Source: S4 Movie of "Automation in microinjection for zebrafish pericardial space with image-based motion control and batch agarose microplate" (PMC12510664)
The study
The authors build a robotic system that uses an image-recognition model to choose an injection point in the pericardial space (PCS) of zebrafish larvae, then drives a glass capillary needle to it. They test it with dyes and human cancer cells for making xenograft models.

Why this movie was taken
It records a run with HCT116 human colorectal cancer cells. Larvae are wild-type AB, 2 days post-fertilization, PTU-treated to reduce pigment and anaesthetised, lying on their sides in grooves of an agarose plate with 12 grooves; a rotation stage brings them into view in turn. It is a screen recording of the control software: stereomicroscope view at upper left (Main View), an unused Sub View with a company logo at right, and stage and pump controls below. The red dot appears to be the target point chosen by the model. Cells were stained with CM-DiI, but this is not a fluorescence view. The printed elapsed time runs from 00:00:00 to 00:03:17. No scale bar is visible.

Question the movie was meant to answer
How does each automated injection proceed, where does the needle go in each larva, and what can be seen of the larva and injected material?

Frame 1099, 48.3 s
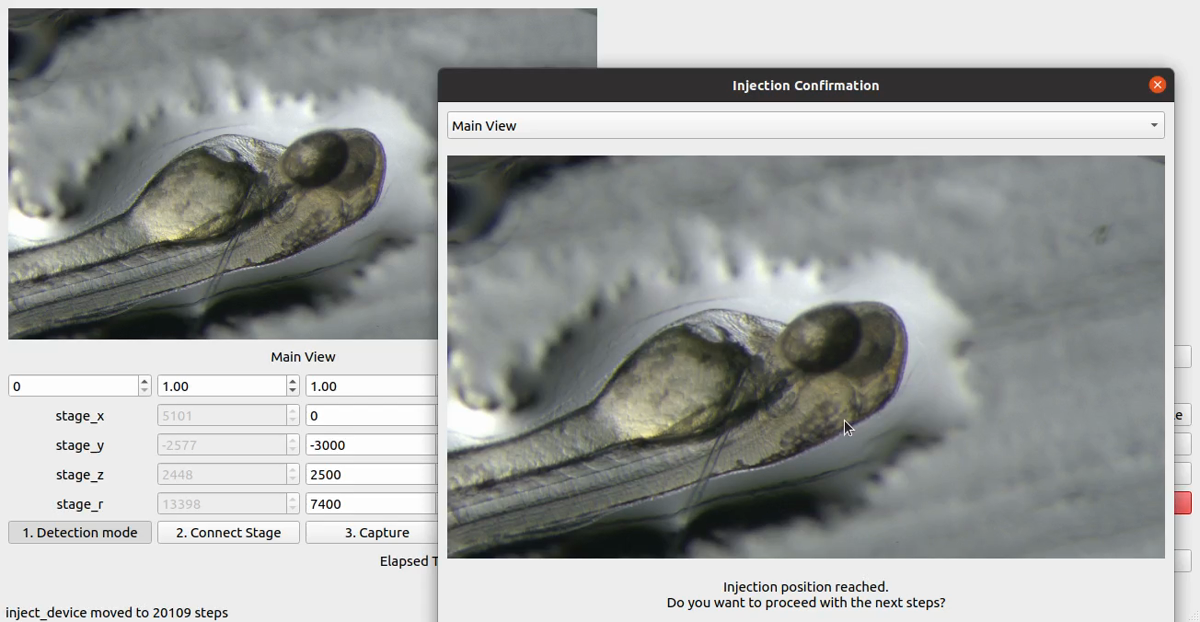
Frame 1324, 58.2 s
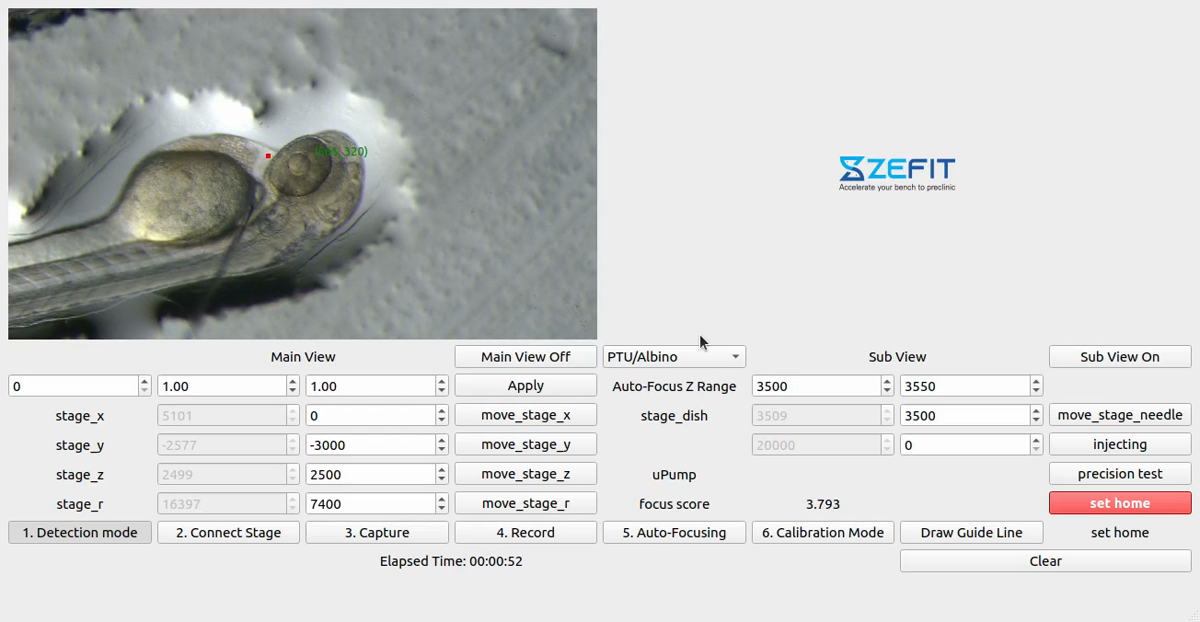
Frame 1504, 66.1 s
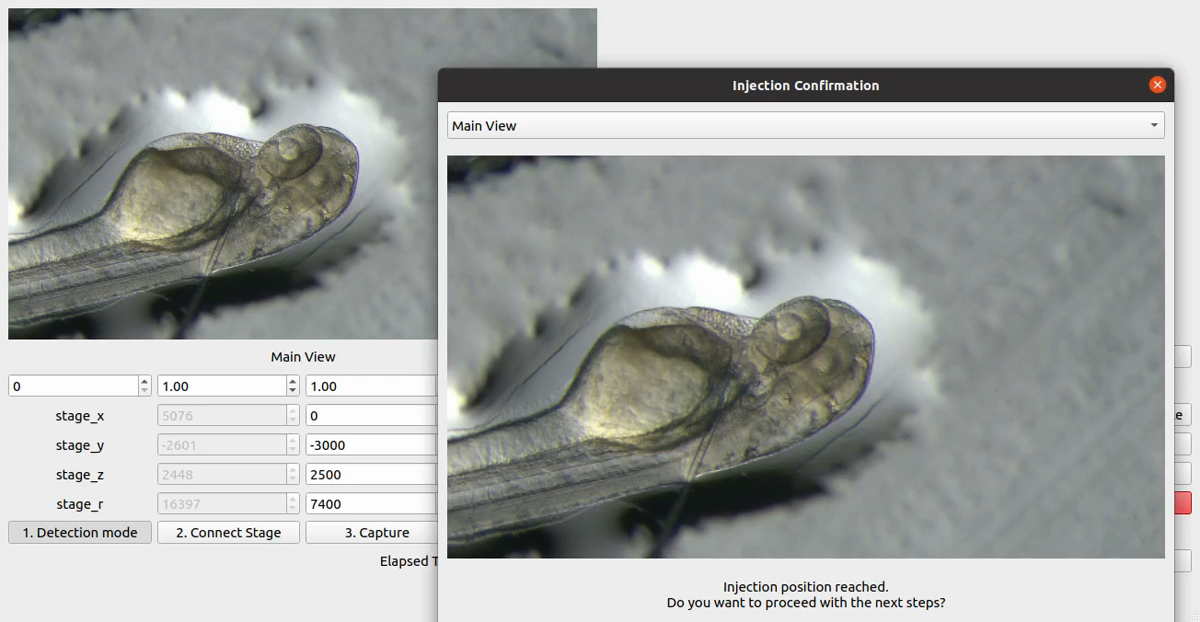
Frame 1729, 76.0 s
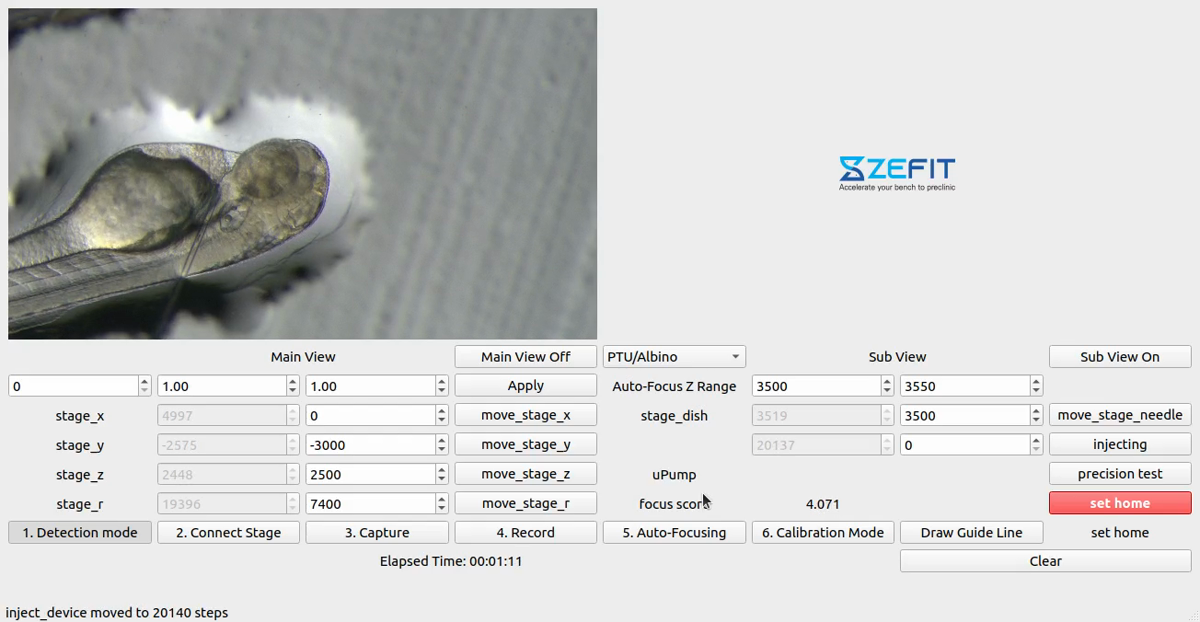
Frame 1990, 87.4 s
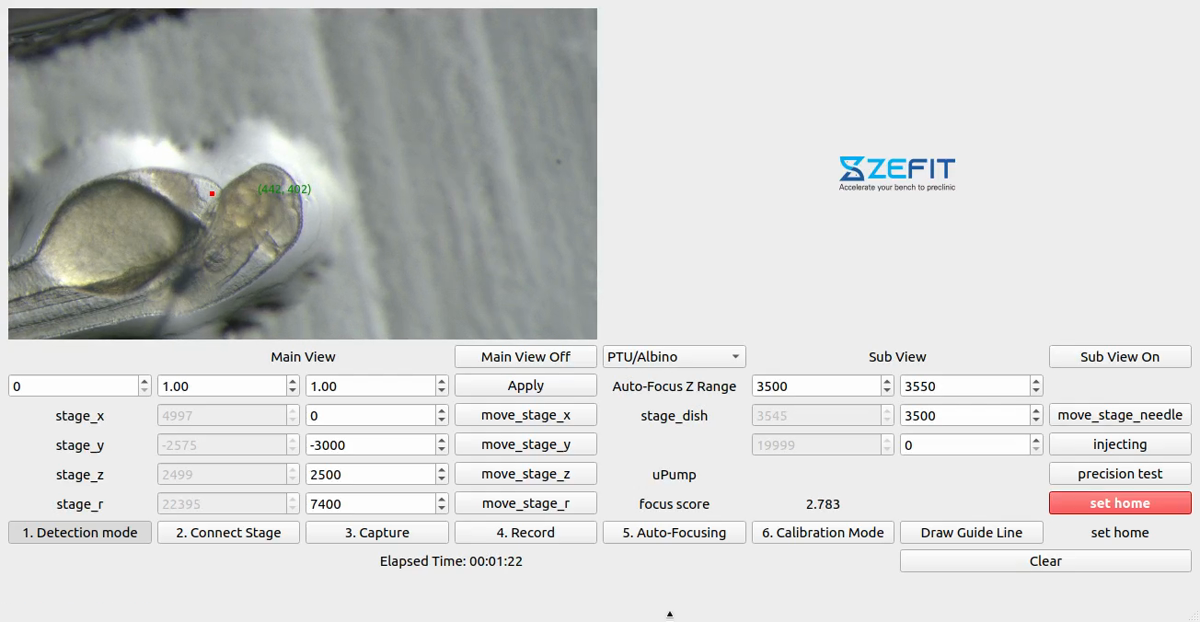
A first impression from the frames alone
Larvae appear to roll about their long axis after the target has been chosen, so the needle may meet different tissue than the model selected. Seen: as the needle makes its last advance, the eye moves to the ventral outline, becomes more oval, and more of the domed head appears behind it. The pose usually stays after withdrawal, with no tail flick. Established: the larvae are anaesthetised and lie loose in grooves, so an off-axis push can turn them. Inference: the target is chosen before this turn and is not marked again during the hold, so the heart, yolk and cavity may move relative to the tip. This is a specific mechanical limit on a two-dimensional target.

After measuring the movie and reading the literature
Injection needle rolls the larva after targeting
When the robot pushes its needle into an anaesthetised zebrafish larva, the body (or at least the head) rolls so that the upper eye slides about a quarter of its own width toward the belly, in 12 of 12 larvae of this run, yet 9 of those 12 were still scored as successfully injected.

First, what could not be tested: there is no side view, no held-still control, no re-run of the authors' model, and hand marks were not blinded. So the roll angle, its cause, and what tissue the tip meets are untested.

A larva lying on its side in a wet groove is a small cylinder that can turn. In this movie the robot marks a point in the heart cavity, then lowers the needle from the dorsal side. As it touches and advances, the upper eye slides toward the belly, and in most larvae the opposite eye or more of the head dome appears behind it.

The motion is real in 12 of 12 larvae. By hand it is 10-24 px, median a quarter of an eye width. Optical flow gives the same direction in 12 of 12, but smaller values; before contact the eye moves at most 0.7 px, and the groove wall at most 0.8 px during the advance. The focusing stage reading is fixed wherever readable. The eye outruns the head's front edge in 10 of 11 measurable larvae; L6 is the exception horizontally, its eye moving across the body. Some details of the first reading fail: the eye is not more oval in L5-L7, and a median 59% of the displacement remains after withdrawal. Trunk flow is inconsistent, so a twist mainly of the head is not excluded. The same motion is seen in three other movies, with weak cases; it was measured only in eight SW620 events.

The interpretation is half right. The target is set before contact and shown in none of the 12 holds. The stored point ends nearer the eye in 11 of 12. It is inside the eye outline in 10, 6 or 4 of 12 depending on how tightly that outline is drawn. That the needle meets different tissue is not shown: in the paper's own example the shaft stops short of the dot. Outcome speaks against serious harm: all 12 moved, 9 of 12 were scored successful at 1 day and 9 of 12 engrafted in the 4-day figure; the SW620 run scored 12 of 12. Larvae are not numbered, so roll cannot be matched to failure.

The authors know of rotation: their target rule was tuned to minimise it, and their model accepts rolled poses at detection. They give no size in the passages read. Other larval robots describe sliding and skin pushed by the needle. What is left is a measured, ordinary mechanical limit.

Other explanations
1) Focus change: against, stage_dish is constant wherever readable and the focus stage moves only later; 2%. 2) Sideways shift without roll: against, the eye outran the head front edge in 10 of 11 and the opposite eye emerges; for, some shift exists (edge up to 6 px, L8-L11), and L6's front edge moved as far horizontally as its eye; alone 3%. 3) Twist or bend mainly of the head: trunk partly out of view and trunk flow inconsistent; 25%, not excluded. 4) Eye turning in its socket: against, lens, eye outline and opposite eye shift together; <2%. 5) Escape twitch: against, no tail flick seen and motion stops with the needle, though the tail is mostly out of view and frames are 0.35 s apart; 2%. 6) Harmless for delivery: 9 of 12 and 12 of 12 successes and granular fill of the cavity in most larvae; about 75% as a general statement.

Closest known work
Nearest: PMC12510664 (source, opened): names rotation during injection as something its target rule minimises; same phenomenon. Left as new: its size, one direction and partial persistence in 12 of 12 larvae of one run. PMC13055049 (passages opened): xenograft robot that tracks skin points moving with the needle and removes water because it lets larvae move; same class of problem, no roll measured in passages read. PMC10825123 (passages opened): agarose grooves to avoid overturning at placement and sliding at puncture; no post-target roll in passages read; its reference list names larval rotation-control and contact-detection papers, not opened. PMC2791086 (passages opened): brain ventricle injection, nothing on roll found. Listing only, not opened: PMC6187386 (poking used to rotate cells on purpose), PMC12537788 (stamped agarose wells).

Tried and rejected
Focus artefact: rejected on stage readings. Optical flow as the main measure: smaller than hand marks in large motions, kept as null control and direction check. '10 of 12 targets lie on the eye': narrowed, since it falls to 6 and 4 with smaller ellipses. 'Tailward in all': rejected, L4 zero and L6 opposite. 'More oval in all': rejected, L5-L7 unchanged. 'Pose stays': narrowed to 59% median. Linking roll to the three failures: not possible, S5 and S6 Figs are not numbered by injection order. L6 shows granular material dorsal to the cavity and L9 a plume at the ventral wall, but roll was average or only slightly above, so no relation is claimed. Degrees and micrometres: rejected, no scale bar and unknown eye depth.

